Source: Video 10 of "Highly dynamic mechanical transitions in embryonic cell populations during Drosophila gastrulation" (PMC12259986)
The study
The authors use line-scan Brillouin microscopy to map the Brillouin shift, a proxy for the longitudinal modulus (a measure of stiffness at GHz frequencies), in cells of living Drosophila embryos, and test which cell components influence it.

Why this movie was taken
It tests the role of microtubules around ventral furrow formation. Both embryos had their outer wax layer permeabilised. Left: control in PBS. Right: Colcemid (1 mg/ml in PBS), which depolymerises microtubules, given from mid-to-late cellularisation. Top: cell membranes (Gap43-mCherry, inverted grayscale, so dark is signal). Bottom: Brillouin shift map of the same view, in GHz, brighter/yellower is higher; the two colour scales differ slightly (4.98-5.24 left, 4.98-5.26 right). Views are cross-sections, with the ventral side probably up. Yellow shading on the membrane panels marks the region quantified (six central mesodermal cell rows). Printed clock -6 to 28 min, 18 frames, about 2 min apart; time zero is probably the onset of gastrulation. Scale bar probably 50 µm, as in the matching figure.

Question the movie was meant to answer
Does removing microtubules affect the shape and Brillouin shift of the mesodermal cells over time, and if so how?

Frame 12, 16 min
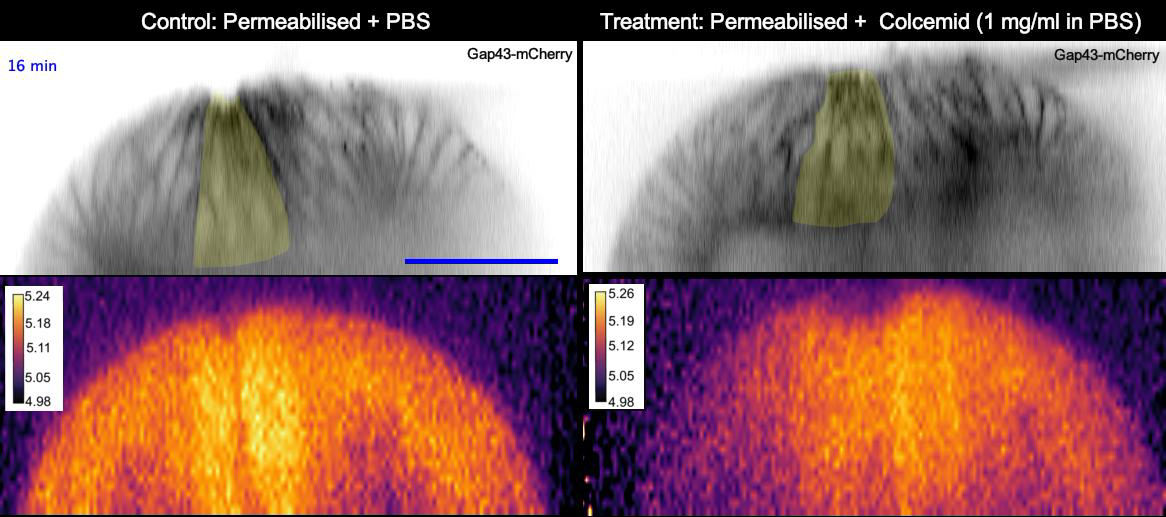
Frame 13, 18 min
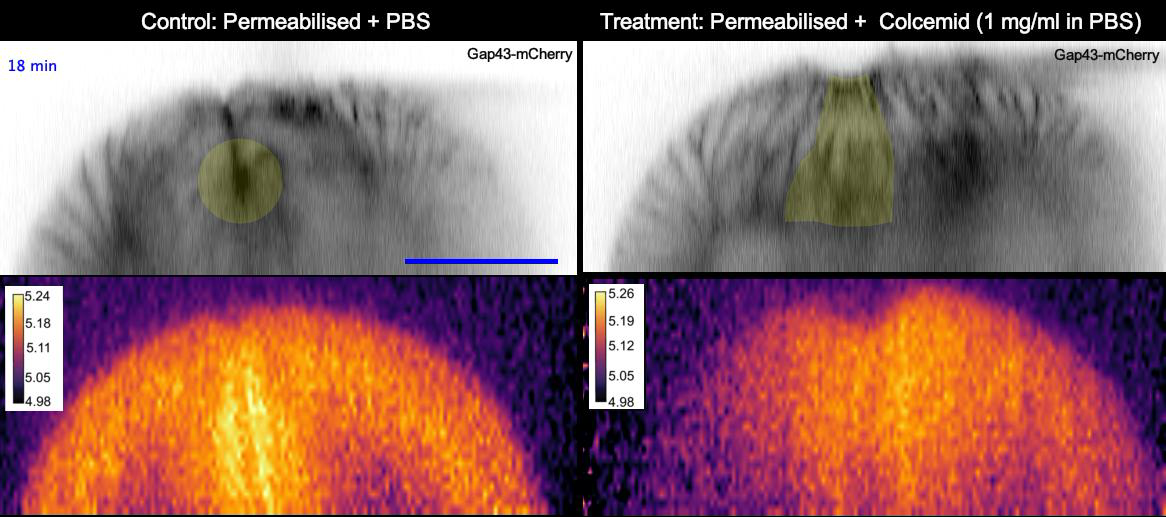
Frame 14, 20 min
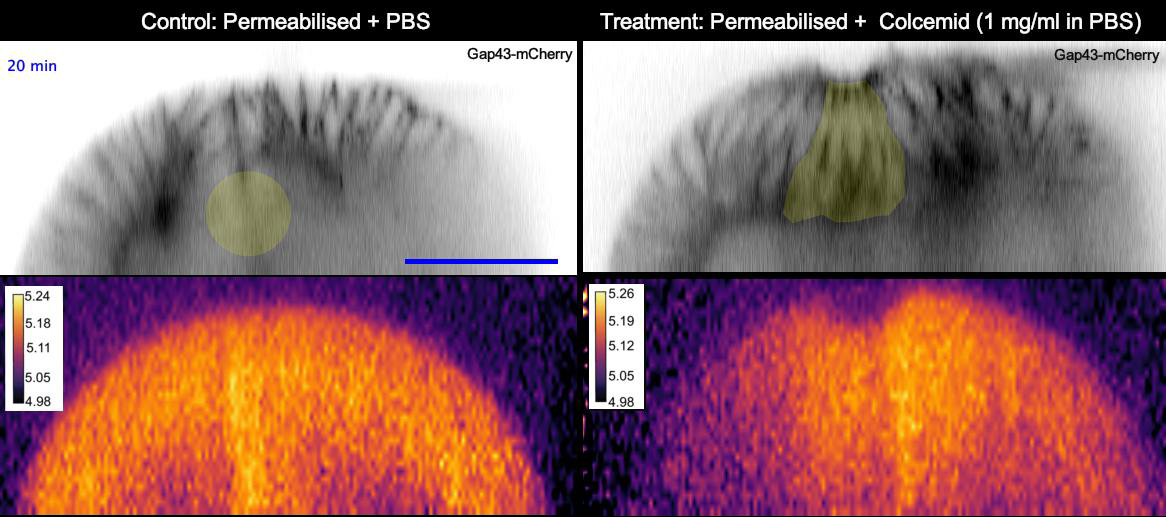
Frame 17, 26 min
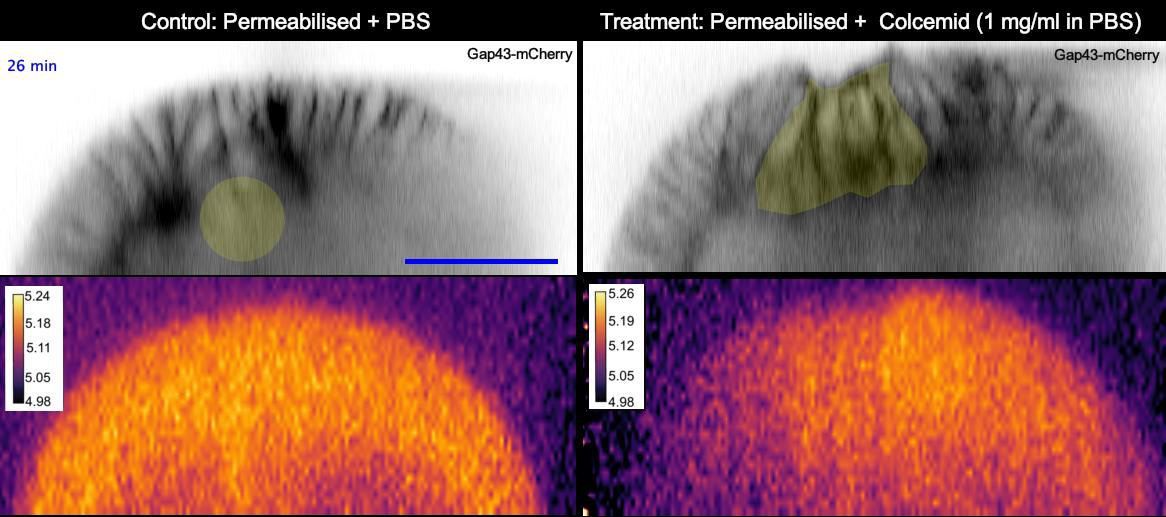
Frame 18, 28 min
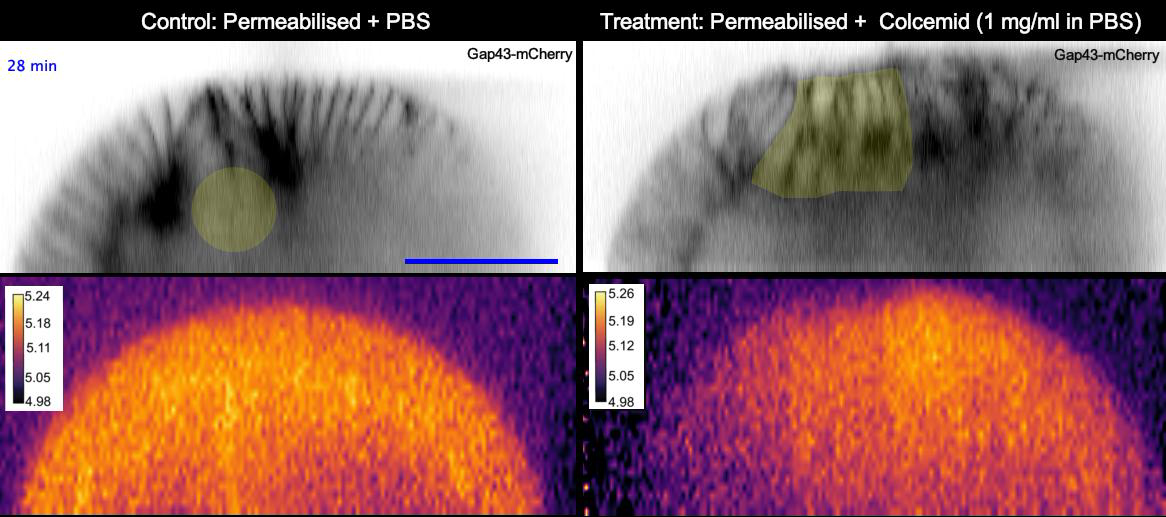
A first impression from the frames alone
The Colcemid furrow regresses: a deep bend opens again instead of closing late. Seen: the cup is deepest near 22 min, still open at 24 min, clearly shallower at 26 min and nearly flat at 28 min, with the shaded apices spreading again and the mesoderm still at the surface. Inference: the bend was held by ongoing apical tension and never passed the point after which folding sustains itself. Microtubule loss could weaken junctional force transmission, cell shortening or maintenance of tension. Drug toxicity and embryo health remain alternatives with one embryo.

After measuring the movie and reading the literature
Drug-treated fly furrow dips, then flattens again
In one fly embryo whose microtubules were targeted with a dissolving drug, the future muscle layer bent inward into a shallow cup about 8 micrometres deep, then lost more than half of that depth within four minutes while its cells stayed on the surface; why it did so was not tested.

What is missing comes first: this is one Colcemid embryo, with no myosin, junction, nuclear or microtubule marker and no replicate movie. The reopening can be measured; its cause cannot.

The fly mesoderm normally bends inward, closes and is internalised. In the Colcemid embryo of Video 10 it bends but does not close, and then the bend opens again (1 of 1 Colcemid movies). Measured as a dent below the surrounding outline, the cup grows from 2.8 µm at 16 min to 7.9 µm at 24 min, then falls to 6.1 µm at 26 min and 3.1 µm at 28 min. The floor rises 4.6 µm at a fixed position while the flanks move about 1 µm. The Brillouin outline, a separate channel, also refills: 7.9 µm at 20 min, 2.5 µm at 28 min.

Several measurements limit this. The two channels put the peak at 24 and at 20-22 min, so the start of reopening is uncertain. The concave area falls by only a third, and the left shoulder sinks, so a broad hollow remains. The shaded cells seem to widen, but the mask is hand-drawn, its area jumps, and the membranes inside it rise from 3 to 5. The cup is shallow, not deep, and the movie stops at 28 min.

The simplest account is that a weak furrow, still dependent on apical tension, relaxed. Early but not late furrows flatten after acute actomyosin inhibition, and microtubules are reported to help restore lost actomyosin-junction attachments. The main rival is timing: stranded cells may round up in EMT or mitosis. Methods mention EMT on the surface and rounded-looking profiles appear at 26-28 min. Different tissue entering the slice is also possible.

Neither of the two other movies opened has Colcemid. The wild-type and twist-heterozygous embryos internalise, and the twist homozygote forms no comparable cup by eye. Fig. 4f shows what seems to be a second Colcemid embryo, indented and later nearly flat. The paper thus displays the event but describes only failure to invaginate; Supplementary Fig. 3b plots Brillouin shift, not depth.

Furrow regression is known from Brd mutants and myosin inhibition, and Colcemid failure is known. Ko et al. 2019, which might already show this, could not be opened. What is left is a time course in one embryo: a modest new case of a known kind.

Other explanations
1. Scheduled later events on a failed furrow, about 30%: mesodermal EMT or mitotic entry rounds the cells and ends apical constriction. For: Methods say Colcemid masks ran until mesoderm cells 'had undergone EMT on the surface of the embryo'; bright rounded-looking profiles below the apex at 26-28 min; Colcemid would hold mitotic cells rounded (established knowledge). Against: no nuclear or mitotic marker, rounded profiles only suggestive. It can coexist with the best explanation.
2. Different tissue entering the fixed slice, by germband movement or an uneven furrow, about 12%. For: mask area jumps and membrane count rises; the hollow shifts left. Against: the dent refills progressively at one place with stable flanks. Needs the full volume.
3. Ectoderm pulling the furrow open, as in Brd mutants, about 5%. Shoulder spacing widens from about 80 to 103 px (26 to 34 µm) at 26-28 min; no ectodermal myosin measured.
4. Toxicity or light damage, about 5%. The PBS control completes invagination under permeabilisation, which argues against permeabilisation alone.
5. Enlarged apical blebs, reported after Colcemid, filling the cup: possible contributor, not resolved here.
6. Display, drift or repeated-frame artefact: under 3%.

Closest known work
Nearest opened: PMC8896829 (passages read): acute myosin inhibition in the early phase makes the indentation disappear; later inhibition does not. Same: shallow furrow flattens. Differs: optogenetic Rho1 inhibition, no microtubule loss.
PMC5693868 (passages read): Brd-mutant furrow forms, fails to close and regresses before mitosis. Same: furrow forms then unfolds. Differs: cause assigned to ectodermal contractility.
PMC11466282 (passages read): Colcemid injection, random nuclear position, enlarged blebs, 'ultimately the ventral furrow failed to form' at t0+10 min. Same drug and tissue; no reopening in the passages read; its Video 1 was not viewed.
PMC6683747, Ko et al. 2019: could not be opened; known only through review PMC7054018 (passages read). It may already show this relaxation.
Ko et al. 2020 on apical constriction reversal upon mitotic entry: recalled, not found; a lead only.
Left as new: the depth and time course of reopening in one Colcemid embryo.

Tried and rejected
Rejected: repeated or spliced frames; vertical drift or scaling (flanks stable); membrane-signal edge artefact (Brillouin outline also refills). The hull-depth measure detects the early control furrow (4.0 µm at 16 min), but on rough surfaces it reads 2-5 µm from cell bumps, so control values after closure and twist values were not used as furrow depth. The hull window in a check ends at x=301, beside a static bright spike near x=308, which fixes the right shoulder; fixed-position heights and the Brillouin outline with a wider window do not depend on that edge and agree. Twist scale-bar detection failed in a check (bar 0), so those values are not in µm; the bar was recovered in a check but twist was judged by eye. Shading was not used for amounts. The stage-one claim that the cup is deepest at 22 min is corrected for membranes to 24 min.

